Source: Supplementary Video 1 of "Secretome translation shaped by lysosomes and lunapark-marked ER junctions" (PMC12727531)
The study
The authors use live-cell single-molecule imaging in cultured human cells to ask whether mRNAs that encode secretory and membrane proteins ("secretome" mRNAs) are handled at particular places on the endoplasmic reticulum (ER), a membrane network of tubules, junctions and sheets.

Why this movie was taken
It is part of the basic description of the reporter, in U-2 OS cells with no drug treatment described. The reporter mRNA, SiT-EGFP, encodes the first 45 amino acids of a Golgi membrane protein (sialyltransferase) fused to EGFP, and carries 24 MS2 binding sites, so that each mRNA bound by fluorescent MS2 coat protein can appear as a spot (red). The ER is marked by SNAPf-tagged Sec61β, a general ER membrane marker (cyan/blue; overlap with red can look pink or white). Single panel, spinning-disk confocal microscopy. The clock printed in the frames runs from 0.0 to 60.0 s; 61 frames, so about 1 s apart. Scale bar 5 µm.

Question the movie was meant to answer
Where are individual reporter mRNAs relative to the ER, and how does each one move, if at all, over a minute?

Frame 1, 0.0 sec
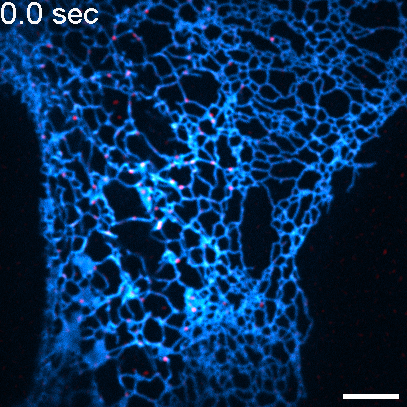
The ER in this flat part of a U-2 OS cell is a continuous membrane system, and the experiment asks where single secretome mRNAs sit on it and how they move. Sec61β outlines polygons of tubules joined at three-way junctions, with denser patches that are probably small sheets or tightly packed tubules. From other work, a ribosome translating a message like SiT-EGFP exposes a hydrophobic signal-anchor, signal recognition particle brings the complex to the Sec61 translocon, and the nascent chains then tether the mRNA to the membrane. MS2 coat protein marks the RNA itself, so a spot does not tell us whether that mRNA is being translated.

At time zero, most distinct mRNA spots lie on or touch ER tubules, junctions and denser patches, as expected if many are tethered. They are unevenly spread, more frequent in the cell's central network than in the fine mesh of its broad extension. A few, including two in one large ER-free gap, appear to be in cytosol; they could be untethered mRNAs, or mRNAs on ER outside the focal plane. Faint specks beyond the cell edge show that the dimmest signals may be background. Overlap in one frame cannot prove attachment; spots that stay with moving tubules would be stronger evidence.

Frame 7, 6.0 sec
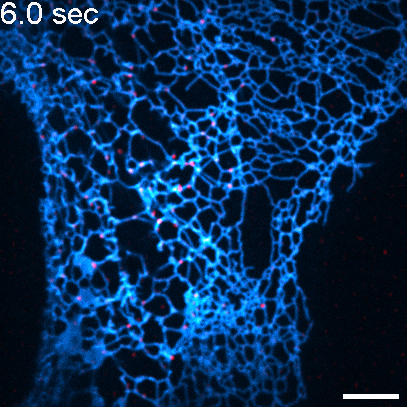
Over these six seconds the tubular ER remodels quickly, while many SiT-EGFP mRNAs stay with it. In the central network, a tubule arching across a large gap stays connected throughout but meets other membrane: it carries a short free-ended branch at 1 s, a straight free-ended tubule about 3 µm long crosses it at 2 s, and by 4 s only a smooth arc remains. By 5–6 s a free-ended tubule projects into a neighbouring polygon that has opened up. In other cells such changes come from motor-driven tubule extension, retraction and atlastin-mediated fusion; these frames do not show which acts here.

Several mRNAs on tubules and junctions, including a pair at the right of the central network, shift by only a few tenths of a micrometre, as expected for membrane tethering. By contrast, the two spots in the ER-free gap are gone by 2 s, and dim signals in the lower central gap shift by up to 0.7 µm between frames from 3 to 5 s, which favours diffusing, untethered mRNAs moving through focus. A blurred signal that comes into view in another gap by 6 s could be untethered or held just out of focus. One spot beside the dense central ER stays put though it barely overlaps membrane, so low mobility alone does not prove tethering.

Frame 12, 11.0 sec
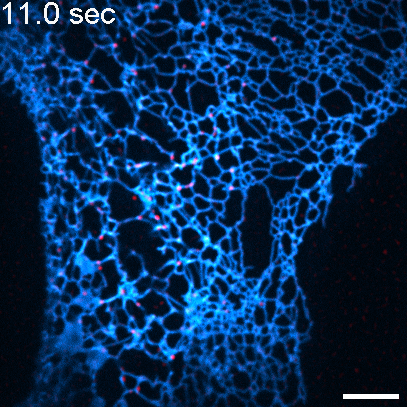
The ER keeps rewiring while many SiT-EGFP mRNAs hold their places on it, which strengthens the case for tethering. The free-ended tubule reaches the far side of its polygon at 7 s, at a junction that carries an mRNA, stays joined through 9 s and has let go by 10 s. By 11 s it has met a second tubule rising from the polygon's lower side, dividing the polygon in two. In other cells atlastin fuses such contacts, but fusion itself is not resolved here. The mRNA at the first junction keeps its place within a few tenths of a micrometre as that contact forms and is lost.

The mRNA pair at the right of the central network again shifts by only about 0.2–0.3 µm. The static mRNA beside the dense central ER now overlaps the tubule that leads to it, so it was probably tethered after all.

Not all mRNAs in gaps behave alike. In the lower central gap a bright signal appears at 7 s and is gone at 8 s, consistent with free diffusion through focus. Another signal stays in an upper-left gap from about 7 to 10 s, then vanishes. The blurred signal that appeared by 6 s stays nearly in place through 9 s, and probably longer, so it may be confined or attached to out-of-focus ER.

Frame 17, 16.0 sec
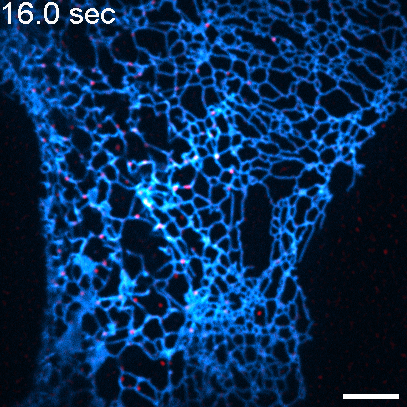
The ER is pushing out new membrane while tethered and untethered mRNAs behave differently beside it. A free-ended tubule along the cell's inward-curving right margin lengthens by about 3–4 µm, mostly between 13 and 16 s. About 1 µm/s suits motor-driven extension along microtubules, known from other cells but not shown here. No clear mRNA rides on it.

On the central network, the pair at the right and another pair sharing a tubule shift only about 0.1–0.3 µm, as expected for membrane tethering. By contrast, a signal in the gap left of the dense central ER jumps about 1 µm between frames from 11 to 14 s, if it is one molecule, so it is probably diffusing in cytosol.

Other signals in gaps barely move: one in a smaller gap below the lower central one stays within about 0.3 µm from 13 to 16 s, which argues for confinement or attachment to something not visible in this plane. Near the bottom, a bright mRNA sits at an ER junction through 15 s; at 16 s the brighter spot lies roughly 0.9 µm away in a gap. A second, dimmer signal had already been beside that junction at 13–15 s and a faint one still lies on the tubule at 16 s, so two molecules are as likely as a release.

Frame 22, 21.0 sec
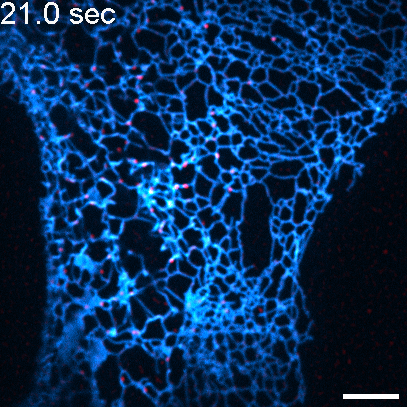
A junction in the central network, bordering the large upper polygon, now gives the stronger test of tethering: its mRNA travels with it. The two shift together by about 0.8 µm from 16 to 19 s, then slow, as expected if the message is anchored to membrane that the cell is pulling or relaxing. The mRNA pair sharing a tubule again moves only about 0.1–0.2 µm.

The extended tubule at the right margin no longer shows a clear free end and appears to have joined the network, though fusion is not resolved.

Off visible ER, the blurred signal first seen in its gap at 6 s is still there and stays within about 0.4 µm, too little for free diffusion; it is probably confined or bound to something out of focus. The mRNA beside the dense central ER is distinct through 20 s and much fainter, but in the same place, at 21 s; a dip in focus could explain this better than detachment.

Near the bottom, a faint signal stays against the tubule by the earlier junction from 16 s and brightens at 19–20 s, so the apparent release was more likely a second molecule.

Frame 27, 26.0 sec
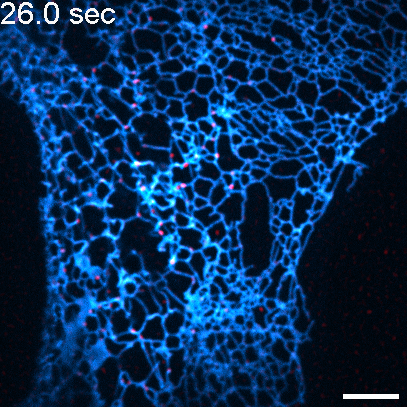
The ER loosens one link in the central network while neighbouring mRNAs keep their membrane positions, so rewiring here need not release a message. A short strand that meets the underside of the large upper polygon from the lower left lets go between 22 and 23 s. The underside itself stays connected: from 24 to 26 s its left end is bent into a sharp, dimmer kink that resembles a free end, but membrane still links it to the polygon's left wall. This fits a tubule that has lost a sideways pull, though tension is not measured.

The mRNA at the polygon's left junction moves with its membrane by about 0.5 µm, mostly between 21 and 22 s, then stays within about 0.2 µm. This step fits anchoring to membrane that is pulled and then settles. The mRNA beside the dense central ER, faint at 21 s, is distinct again at 22 s in nearly the same place, near the underside's right end, and stays within about 0.2 µm. It was therefore probably bound all along, with a brief loss of focus.

To the left, the mRNA off visible ER again stays within about 0.2 µm, while a fainter signal nearby shifts about 0.7 µm between 25 and 26 s. Mobility there therefore differs between molecules, if that faint signal is a single mRNA.

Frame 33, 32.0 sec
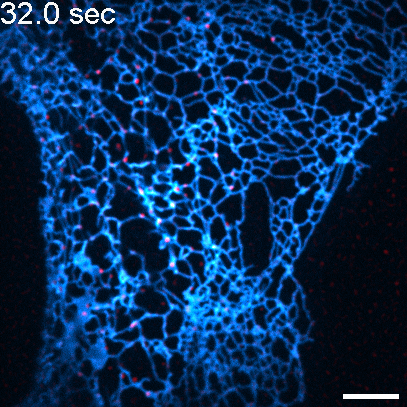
The ER folds the underside of the large polygon without opening it, and messages beside it mostly keep their places. The tubule remains continuous through 30 s, and a second link rejoins its left end from below at 28–29 s. At 31 s it is drawn into a V whose lowest point lies about 0.7 µm below its earlier line, and by 32 s other strands meet it there. Such a quick change of shape fits a pull on connected membrane, from a motor or from neighbouring tubules; neither is visible here.

The mRNA near the underside's right end stays within about 0.3 µm until 30 s, then shifts slightly as the membrane rearranges. The pair at the right barely moves, and an mRNA above the lower central gap stays on its tubule. Higher up, another drifts about 0.6 µm beside a shifting ER patch, probably carried by it.

The mRNA at the polygon's left junction dims to roughly half by 31–32 s, but a spot remains at the junction, so focus loss or bleaching is likelier than detachment. By contrast, a faint signal in the gap below the underside jumps about 0.9 µm between 29 and 30 s, then disappears, suggesting an untethered mRNA if it is one molecule.

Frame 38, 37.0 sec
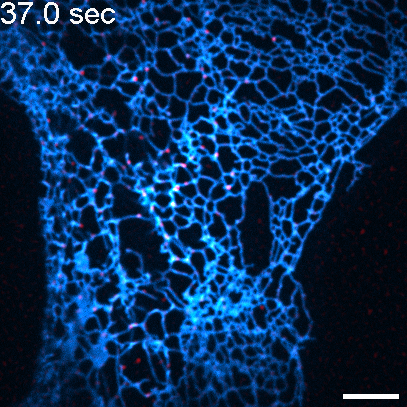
The underside of the large polygon stays connected but is pulled from a V into a slanting strut by 36–37 s, so a tubule can be reshaped without breaking. The mRNA at its right end stays within about 0.3 µm.

Farther down, the tubule arching over the lower central gap spans it in every frame, and its mRNA shifts by about 0.6 µm and then settles. In the gap below this arch the ER is searching: a free-ended tubule projects about 1.7 µm from the right side at 35–36 s and has largely retracted by 37 s, while a hooked tubule on the lower side keeps the free end it has had since the start. In other cells such probing tubules slide along existing microtubules, usually driven by kinesin-1 [PMC7090928]; no track is visible here.

Two mRNAs on the ER strand bordering that gap follow its small shifts. One keeps its brightness, while the other appears at 37 s as two weaker signals about 0.4 µm apart, so it may be two messages. The pair at the right again moves only about 0.2 µm.

In a gap near the bottom, a signal moves nearly 2 µm between 32 and 33 s, suggesting cytosolic diffusion if it is one molecule.

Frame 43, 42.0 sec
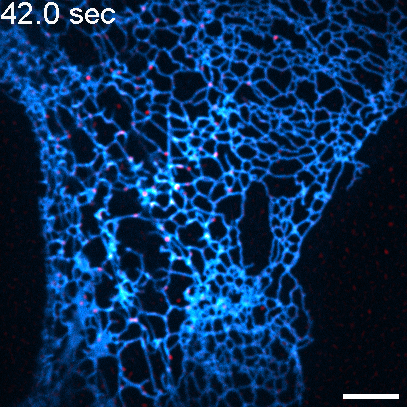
The central ER straightens out within seconds, while the messages beside it largely keep their places. No continuous strand is evident here through 40 s; by 41 s a straight tubule has appeared, and by 42 s it runs unbroken for at least 5 µm. That speed and straightness suggest pulling along a microtubule, although existing tubules drawn into line or into focus could look the same.

The mRNA beside this strand sits at the right end of the slanting strut, stays within about 0.6 µm and is not swept along the strand, so it is probably held by the strut. Another message on ER to its left also moves by no more than about 0.6 µm, and the one on the tubule arching over the lower central gap barely moves. Below that arch the free-ended hook persists, so that tubule has not found a partner.

Signals in gaps move more. One in the upper-left gap shifts by about 0.4–0.6 µm per second between 37 and 39 s, and another left of the strut by about 1 µm or more. Near the bottom a signal wanders by 0.5–0.8 µm per second inside its gap from 37 to 39 s and is almost gone at 40 s. If each is one molecule, these fit cytosolic diffusion.

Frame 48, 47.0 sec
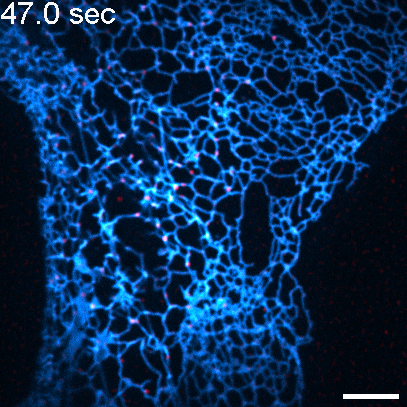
The straight ER strand in the central network lasts all five seconds while its upper end swings about 0.8 µm to the left. It is therefore a genuine tubule under shifting tension, not a chance alignment. From about 44 s a second straight stretch, roughly 4 µm long, forms on the far side of the dense ER at its base. This could reflect pulling along a microtubule, but neither motor nor track is visible.

The brightest mRNA at the strand's base and the one on the tubule arching over the lower central gap shift by only about 0.1–0.2 µm, so local remodelling need not displace messages. The mRNA beside the strand moves about 0.7 µm left as the strand leans that way, and lies on it by 47 s. Higher up, an mRNA at a polygon's right junction moves about 0.8 µm along with that junction, as expected for membrane tethering. One on lower central ER brightens at 45 s where a dimmer signal already lay, so it probably came into better focus on the membrane.

Off the ER, one upper-left signal vanishes within a second, and a blurred one appears at 46 s in the gap above the arching tubule, shifting about 0.5 µm by 47 s. Both fit untethered mRNAs crossing the focal plane.

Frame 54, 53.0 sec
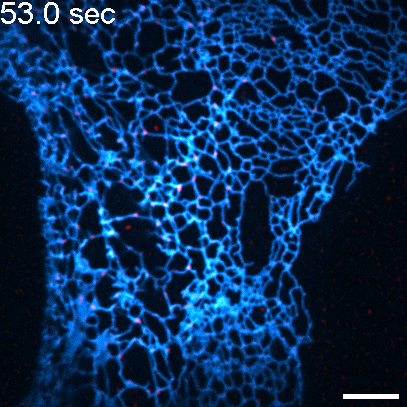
The central ER relaxes from straight tubules back into polygons, while most nearby mRNAs keep their places. The straight strand keeps leaning left until about 50 s, then bends and is replaced by a wider polygon by 52–53 s. The straight stretch below the dense ER also gives way to short-sided polygons by 53 s. This suggests that the pulling force or attachment was lost and membrane tension re-formed the mesh, though tubules moving out of focus could contribute.

The brightest mRNA at the strand's base and the one on the tubule arching over the lower central gap shift by only about 0.1–0.3 µm. An mRNA on the strand itself moves with it to 50 s, then appears about 1.2 µm farther left by 52 s, along a tubule that joins the strand there. That fits sliding along membrane, but two signals lie on this tubule by 52 s, so identity is uncertain. At 53 s one signal is blurred inside the new polygon, possibly released from the ER, possibly another molecule.

The blurred signal in the gap above the arching tubule is gone by 48 s, and another appears just below that tubule at 53 s, again consistent with untethered mRNAs.

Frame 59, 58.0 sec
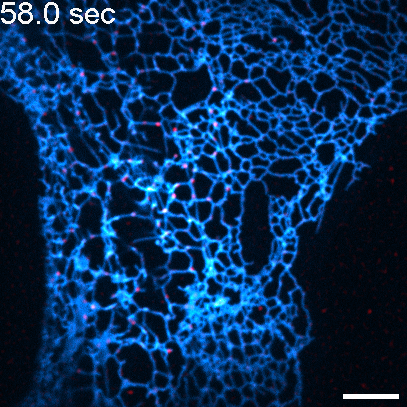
The ER is extending new tubules again, and one mRNA appears to slide along a tubule that is joined at both ends. The recent central polygon keeps its outline through 55 s; at 56 s its lower side, which carries an mRNA, seems to lie about 0.5 µm higher as a nearly horizontal tubule, unbroken in every frame to 58 s. Over those two seconds the mRNA advances about 0.4–0.5 µm/s along it to the right-hand junction. A message tethered by its nascent chain could drift this way in fluid membrane, or the tubule itself could be moving. A fainter signal on the same tubule shifts only about 0.2 µm from 57 to 58 s, which favours sliding.

New free-ended tubules do grow nearby: a straight one just below, about 2.5 µm long by 57 s; one crossing the lower central gap at about 1 µm/s; and one about 3 µm long along the right margin from about 55 s, without a clear mRNA on it.

The possibly released signal moves about 1 µm/s to the right until 55 s, then stays within about 0.4 µm per frame and touches ER by 58 s. If it is one molecule, it may have diffused and then been captured.

The brightest mRNA, previously almost still, drifts about 0.8 µm alongside shifting membrane, while the one on the arching tubule barely moves. Signals below that arch come and go within a second, consistent with untethered mRNAs.

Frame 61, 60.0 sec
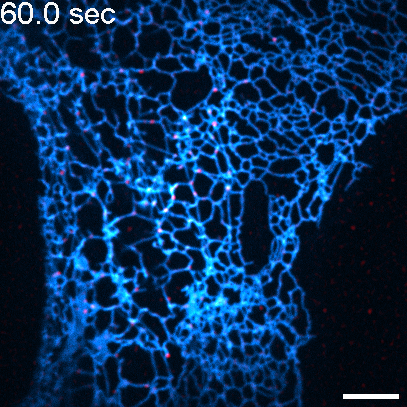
The ER completes two new connections in the central network, while the sliding mRNA stays on its tubule. By 59–60 s the straight tubule below has extended about 1 µm more and meets ER on its right. The tubule crossing the lower central gap reaches the end of the hook, which had stayed free all minute. Fusion is likely but not resolved; in cells generally, atlastin makes such three-way junctions and lunapark stabilises them [PMC6588657]. The free-ended tubule at the right margin instead shortens slightly.

On the horizontal tubule, still unbroken, the mRNA goes back about 0.6 µm by 59 s, then holds, while a fainter signal on the same tubule stays within about 0.3 µm. The message therefore seems held to the membrane but free to move along it.

The possibly captured message remains against ER, and the brightest mRNA moves only about 0.2 µm. A blurred signal below the arching tubule jumps about 2 µm per frame, if it is one molecule, as expected for cytosolic diffusion.

Over the minute, most distinct messages stayed with moving ER, while a minority diffused. Position and motion alone cannot show which were being translated.

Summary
In this U-2 OS cell, the ER remodels within seconds while many SiT-EGFP mRNAs stay attached, or apparently attached, to it. From other work, ribosome–nascent chain complexes hold such messages on the membrane [PMC9217131]. A free-ended tubule docks across a polygon at 7 s, lets go by 10 s and meets another tubule by 11 s. A margin tubule lengthens 3–4 µm, mostly at 13–16 s. The underside of the large upper polygon kinks at 24–26 s and folds into a V at 31 s without breaking. Straight strands form around 41–47 s and relax into polygons by 53 s, then new tubules extend and two meet ER by 60 s. These changes fit pulling along microtubules, membrane tension and fusion, none of which is directly resolved.

Through this rewiring, many messages shift only 0.1–0.3 µm between notes, and some move with junctions or strands (16–22 s, 42–47 s). One slides back and forth along a continuous tubule (56–60 s). A minority cross gaps or vanish within a second, as diffusing messages would. Apparent release or capture stays uncertain because identities can switch.

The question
The movie answers partly. About 95% of the roughly 80 clearest signals per frame lie on or within 0.1 µm of ER, against about 60% of the in-cell area, though some ER signal leaks into the mRNA channel and would raise the first figure. Nearly all are in the central network; only about 3–5 lie in the extension's fine mesh. Many are nearly still: the lower member of the pair at the right stays within about 0.3 µm in the frames at 0, 16, 32, 47 and 60 s, and an mRNA on the tubule arching over the lower central gap stays on it in every frame, within about 1 µm. Tethering is best supported when mRNA and membrane move together, as at the junction at 16–22 s; across many tracks, mRNA steps correlate modestly with local ER shifts (about 0.3 where membrane moves, near 0 when shuffled). Rapid jumps in gaps (11–14, 32–33 and 58–60 s) suggest free diffusion.

The movie alone cannot establish junction preference, dwell time or translation. Companion movies of other cells help: marks for low-mobility mRNAs make up about 95% without drug but only about 6% under puromycin, which strips nascent chains from ribosomes. Slow motion of this reporter therefore depends largely on translation.

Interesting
1. Some signals barely move off visible ER: one in an upper-left gap stays within about 0.5 µm from 6 to 34 s, dimming at times, and is gone by 35 s. It could be an mRNA on another organelle or on out-of-focus ER, or a non-mRNA deposit. A stationary speck beyond the cell edge, present from 0 to 43 s, makes the last a real concern. The immobility is fairly certain, its cause is not. Organelle markers, z-stacks and cells lacking the reporter would help.

2. A tall ER-free gap, about 8 by 2.5 µm, persists on the right side all minute while nearby polygons rearrange. An organelle or cytoskeletal structure might exclude ER. Persistence is clear, cause speculative. Organelle and actin labels would test this.

3. The mRNA on the nearly horizontal tubule moves about 0.9 µm one way from 56 to 58 s and 0.6 µm back by 59 s, while the tubule stays joined at both ends and a fainter signal on it hardly moves from 57 to 60 s. Tethered messages may thus slide within the membrane. Confidence is moderate for the motion and low for the cause, with one example. Faster imaging with a nascent-chain label, with and without puromycin, could test this.

